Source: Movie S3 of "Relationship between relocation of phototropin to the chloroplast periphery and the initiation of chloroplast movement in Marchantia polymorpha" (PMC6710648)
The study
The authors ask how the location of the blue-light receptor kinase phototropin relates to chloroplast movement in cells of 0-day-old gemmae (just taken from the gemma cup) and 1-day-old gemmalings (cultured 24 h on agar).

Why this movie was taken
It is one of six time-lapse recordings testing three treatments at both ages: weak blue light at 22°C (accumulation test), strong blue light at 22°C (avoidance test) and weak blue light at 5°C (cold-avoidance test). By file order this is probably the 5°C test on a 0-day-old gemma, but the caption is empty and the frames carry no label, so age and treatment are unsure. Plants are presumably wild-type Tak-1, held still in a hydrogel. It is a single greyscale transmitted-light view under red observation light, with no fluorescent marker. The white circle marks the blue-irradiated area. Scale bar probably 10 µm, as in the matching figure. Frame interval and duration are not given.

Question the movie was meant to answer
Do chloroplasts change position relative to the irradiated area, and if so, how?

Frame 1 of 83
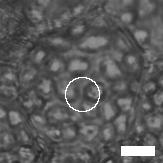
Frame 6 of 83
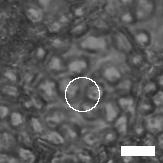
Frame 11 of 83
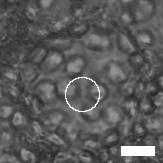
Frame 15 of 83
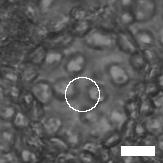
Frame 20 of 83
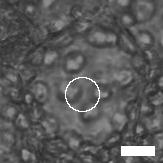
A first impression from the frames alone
The face clears from the outside in, and the irradiated border chloroplasts leave last. Seen: chloroplasts nearest the walls leave the face first (many by about frame 15). The next tier reaches the walls by about frames 29-34, and the three touching the beam leave only over about frames 34-62. The final clear area follows the cell outline, not the beam. Established: local avoidance should act first on the irradiated chloroplasts. Inference: two processes may overlap. One is a cell-wide move to the side walls (cold, darkness or scattered light). The other is a temporary hold at the beam border, where weak-light attraction may compete with repulsion. On this reading the beam delays the nearest chloroplasts before excluding them.

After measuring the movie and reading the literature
Lit-spot chloroplasts are slow as cell face clears
In the one chilled liverwort cell filmed, seven of eight chloroplasts well outside a small weak blue spot slid 3-6 µm toward the side walls within about two and a half hours, while the three at the spot's edge moved 0-3 µm and left later; whether the light caused the delay is untested.

One cell was filmed, and the tests that would settle the cause (off-centre beam, no beam, phototropin mutant, a second cell) are not among the six movies. What follows is therefore a description with an inferred cause.

The cell is a 1-day-old Marchantia gemmaling at 5°C with a weak blue spot at its centre, not a 0-day gemma: it matches the cold-avoidance row of Fig 2b. The figure's axis implies about five minutes per frame.

The described order is partly real. By frame 30 (about 2.5 h) eight chloroplasts that began 8.6-11.8 µm from the beam centre had moved 1.8-6.4 µm outward, seven of them more than 3 µm. The three at the beam border had moved 2.3, 0.2 and 0.65 µm (exact one-sided p=0.012, groups chosen after viewing). The contrast survives drift removal. Later the border three travel at 2.9-4.3 µm/h, as fast as the others had. One of the three moves out, then back into the light between about frames 20 and 50, then leaves along the lower edge.

Several measurements go against the simple version. At frame 15 there is no significant difference (p=0.14), because three middle-tier chloroplasts were equally still. Over all 20 tracked chloroplasts early speed does not depend on beam distance. A chloroplast that was never lit was as slow as the fastest border one, and it remains on the face at frame 83, as does one border chloroplast. 'Slow' is therefore safer than 'last'.

The clearing follows the cell outline, and the one readable neighbour keeps its face chloroplasts, judged by eye. Published work reports that cold avoidance needs both cold and blue light, and that about 5 µmol blue at 5°C gives accumulation instead. A general cold or dark response is therefore unlikely. A signal spreading from the spot, or fairly strong scatter, fits better; neither was tested.

Whether the beam holds its border chloroplasts is undecided. The beam is central, so 'near the beam' also means 'far from the walls', and only one of three moved clearly inward. The 0-day 5°C movie shows no clearing; the 1-day strong-light movie cannot be ordered because its field drifts.

The paper plots three chloroplasts as a mean with large spread: by position two border ones and the slow upper one. The border chloroplast that turned back appears not to be plotted. The order of clearing is not discussed in the passages read, nor found in the related papers opened. The two most relevant earlier microbeam papers could not be read, so novelty is provisional.

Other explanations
1. Position, not light (about 35%): the beam is central, so beam distance and wall distance are confounded; side walls may recruit nearby chloroplasts first. FOR: #6, outside the beam, is also slow and remains at frame 83. AGAINST: 1 border chloroplast (#11) moved inward; the delay is in speed, not only path length.
2. Active hold or weak-light attraction at the beam edge, the first reader's idea (about 12%). FOR: #11's inward move of 1.5-2.5 µm; low blue at 5°C can attract. AGAINST: only 1 of 3 clearly moves inward; #10 moves steadily outward from about frame 20; #13 shows no clear inward move beyond about 1 µm, near the drift.
3. Cold or darkness alone (about 5%). AGAINST: 1 of 1 readable neighbour keeps its chloroplasts; cold avoidance needs blue light; dark positioning was induced over 1-4 days, against about 7 h here.
4. Focus or drift artefact (<3%). AGAINST: continuous outward tracks in several directions, larger than drift.

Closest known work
Nearest opened: PMC6710648 (source): same cell, whole-face clearing visible in Fig 2b, three-track mean only. Left as new: the order, i.e. 3 of 3 border chloroplasts lagging 7 of 8 unlit ones, and #11's return into the light.
PMC7241815 (opened): cold avoidance is a move away from weak blue light, needs cold plus blue; about 5 µmol gives accumulation at 5°C. Whole-field or polarised light, no ordering around a spot; summarises the 2017 microbeam result.
PMC9802274 (opened): same microbeam method, at 22°C; cold avoidance by incubator only.
PMC5045877 (opened): cold positioning is actin-dependent; snapshots only.
PMC12812097 (opened): movement away from irradiated area in cold; passages read give no order.
PMC4853393 (opened): strong blue can activate accumulation and avoidance together; no cold case.
PMC32106 (Kagawa & Wada 1999, Adiantum microbeam avoidance) could not be opened; the 2017 cold microbeam paper was not found. These are the likeliest places for an earlier report.

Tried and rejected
Texture-based clearance-time map: classified only 16% of the face, no useful ordering. Correlation of early speed with beam distance over all 20: none. Border against middle tier at frame 15: not significant. Kymographs of s002 to test beam-outward clearing: field drift dominates. Drift, repeated frames and brightness change as causes: rejected. First-stage labelling as 0-day: rejected.

